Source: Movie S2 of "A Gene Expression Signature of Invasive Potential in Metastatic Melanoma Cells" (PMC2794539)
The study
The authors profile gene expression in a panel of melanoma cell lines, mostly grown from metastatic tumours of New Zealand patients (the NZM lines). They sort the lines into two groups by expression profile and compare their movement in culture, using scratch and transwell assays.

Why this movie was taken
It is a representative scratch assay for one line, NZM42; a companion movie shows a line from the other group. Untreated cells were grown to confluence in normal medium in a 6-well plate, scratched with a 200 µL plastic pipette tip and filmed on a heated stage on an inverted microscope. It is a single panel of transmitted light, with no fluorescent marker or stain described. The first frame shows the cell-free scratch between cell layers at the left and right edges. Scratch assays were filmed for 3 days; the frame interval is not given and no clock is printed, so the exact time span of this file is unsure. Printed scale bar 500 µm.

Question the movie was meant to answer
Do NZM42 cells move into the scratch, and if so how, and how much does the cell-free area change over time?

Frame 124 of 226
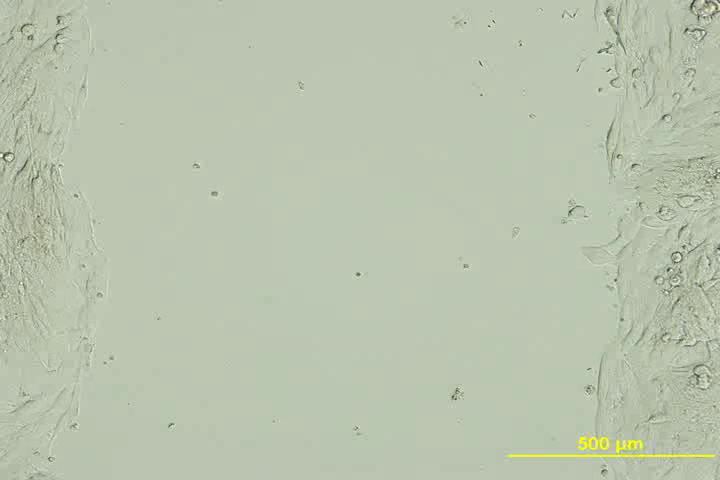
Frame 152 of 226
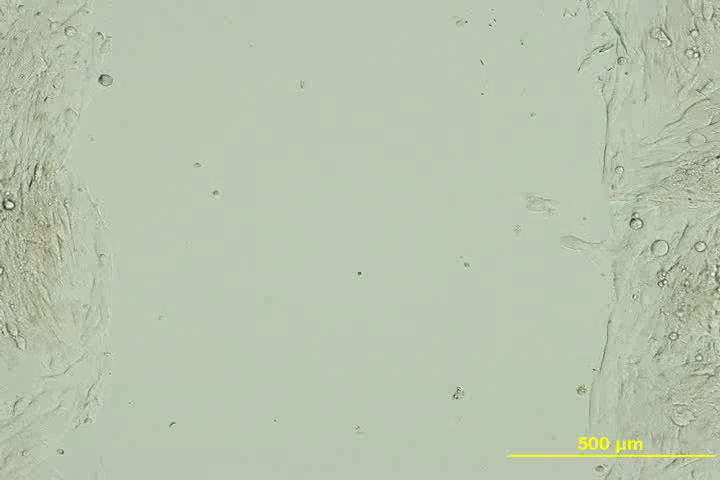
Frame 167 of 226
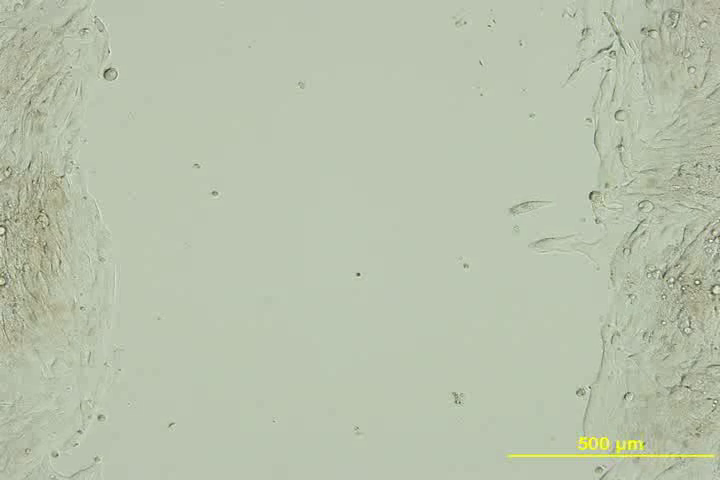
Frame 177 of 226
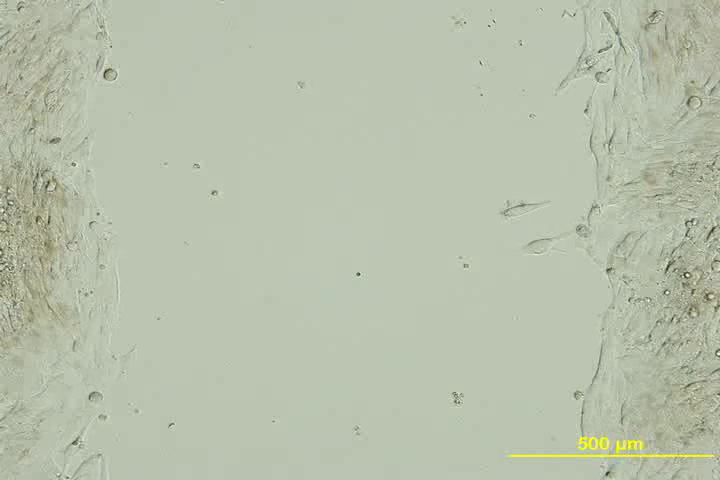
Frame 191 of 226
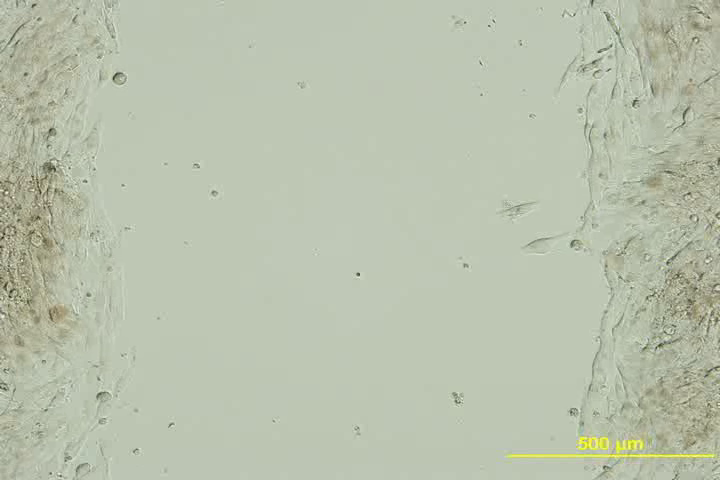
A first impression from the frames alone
Untreated crowded cells progressively darken, probably with melanin, while front cells on new plastic stay pale. Seen: faint darkening in the middle of the left layer by about frames 116-124, unmistakable by 154-180, strong in both layers at 225, with a mostly pale band along each front. Established: melanin absorbs short wavelengths most, and melanin and tyrosinase rise with crowding in some other metastatic melanoma lines (cited in the notes). Inference: crowding or time in culture triggers differentiation in a line that also fails to scatter, so the scratch may expose two cell states side by side, pigmented behind and pale at the edge. The background mentions no pigmentation. Multilayering or ageing medium could contribute.

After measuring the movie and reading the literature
Crowded melanoma cells brown; front cells stay pale
In one scratch test, untreated human melanoma cells behind the cut slowly turned brown, almost certainly by making melanin, while the cells that crept onto the bare plastic stayed much paler, though whether crowding, thickness or cell type is the reason was not tested.

What cannot be tested comes first: there is one NZM42 movie, with no stain, cell count, thickness or inhibitor. So the browning and its position can be measured, but its chemistry and cause cannot.

The browning is real. Both layers are nearly colourless for about 115 frames. The left centre then browns, followed by the right, and last the top and bottom of the left layer. Blue absorbance on the left rises about sixfold and red about fivefold while bare plastic stays constant. The added absorption is blue-weighted: the blue-on-red slope goes from 1.21 at frame 116 to 1.80 at 225. Mere thickening or scatter would not do that.

The position is also real. At the end, the area behind the original cut gained more brown than the newly covered plastic in 44 of 44 rows, and strongly brown blocks make up 169 of 192 behind but only 9 of 145 in front. The front moves about 70-80 px, while the left brown border stays near x 63-66. Limits: colour is stored in 16-px blocks, the right border wanders, and in about 5 of 20 right-hand rows brightness puts it at the front. Front cells also start to brown late.

Melanin is much the likeliest pigment. The paper's Figure 1 shows NZM42 high in tyrosinase and related genes, and the TYR-low line NZM09 stays almost colourless in its film. The paper treats pigmentation as genes and the movies as wound area; I did not find the browning in it.

Why the front is paler is open. Same-age zones start about 50 frames apart, which fits local crowding. Earlier texture predicts later brown on the left (rho 0.51) but not significantly on the right (0.40, p 0.11). Matched for texture, the rear is still several times browner, which weakens thickness as the sole cause but rests on few blocks and a rough proxy; it also shows that texture, my only crowding proxy, does not explain the pale band by itself. Ageing medium and a mobile, paler sub-population remain possible. Two differentiation states side by side is untested.

The nearest opened paper reports unstimulated melanin in packed B16 aggregates, and melanocyte spheroids behave alike. What is left as new is the scratch pattern in this one culture: a new case of a known kind. Melanin per cell with a nuclear count, renewed medium, phenylthiourea and single-cell tracking would decide it.

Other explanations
1. Thickness alone, same pigment per volume everywhere (about 15% as the whole reason for the pale band; it does not explain the time course). For: the front is flat. Against: matched for final texture, rear and front medians are 0.030 against 0.003 (left, n 12 and 6 blocks) and 0.030 against 0.0065 (right, n 25 and 8); matched for pre-onset texture, 0.025 against 0.003 (n 10 and 7) and 0.034 against 0.005 (n 48 and 26). Texture is only a rough stand-in for thickness and left-hand numbers are small, so this is weakened, not excluded.
2. Time in culture or medium ageing with cell-to-cell differences (about 25%). For: late onset everywhere, front included. Against: same-age zones differ by about 50 frames. Not testable without medium change.
3. Paler cells are a more mobile sub-population (about 20%). For: less pigmented SK-MEL-28 clones move more. Against: the gap was entered long before any pigment was visible. Lineages cannot be followed.
4. Debris, dead cells, lipofuscin or scatter (about 5%). One dark rounded cell is near grey (0.20/0.19/0.23), unlike the brown one.
5. Codec, white-balance or lamp artefact (under 2% for the browning). Blocks and an early white-balance jump are real and blur the border, but the rise is also in luma and free plastic is stable.
The percentages overlap, as 1-3 can act together with crowding.

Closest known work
Nearest opened: PMC6349835. B16F10 mouse melanoma aggregates make melanin without alpha-MSH. Same: unstimulated melanin with 3D packing. Differs: mouse, suspended aggregates, no wound, no pale front.
PMC7287162 (opened): normal human melanocyte spheroids nearly double melanin in seven days; no wound.
PMC12975704 (opened): workshop report that over-confluence and long culture alter melanocyte pigmentation; no wound.
PMC8433105 (opened): L-tyrosine-rich medium melanises hamster Ab and slightly B16 cells, not A375; supports the medium/time rival.
PMC11118096 (opened; finding from abstract): less pigmented SK-MEL-28 clones are more migratory; stable clones, not position.
PMC10121471 (opened): high- and low-pigment cells coexist; no density or wound-edge effect in passages read.
PMC6636509 (opened): drug-related plasticity of pigmentation genes; no density effect in passages read.
PMC5309794 (abstract only): zebrafish melanoma cells pigment after extravasation.
Left as new: the spatial record in one NZM42 culture, brown behind the cut and pale in front. Ten searches of open titles/abstracts are a limited test; older density-dependent melanogenesis work may lie outside it.

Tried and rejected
Lamp or medium colouring: free area stable. Repeated frames: near-duplicates only at 4, 7, 10, 16, 19; stage drift about 5.5 px at frame 2 and 2 px later. Gamma: slopes unchanged. Chroma blocks: confirmed; left border also in luma, right border not cleanly. Zone doubling times of 20-40 frames are too noisy at the front to compare rates. Texture matching weakens thickness as sole cause, but on small numbers. Scale-bar rows contaminate the right y400-470 profiles, not used. A last search on wound-edge pigment loss was refused at the limit. Tests needed but impossible here: melanin stain, cell counts or thickness, medium renewal, tyrosinase inhibitor, repeat NZM42 movie.

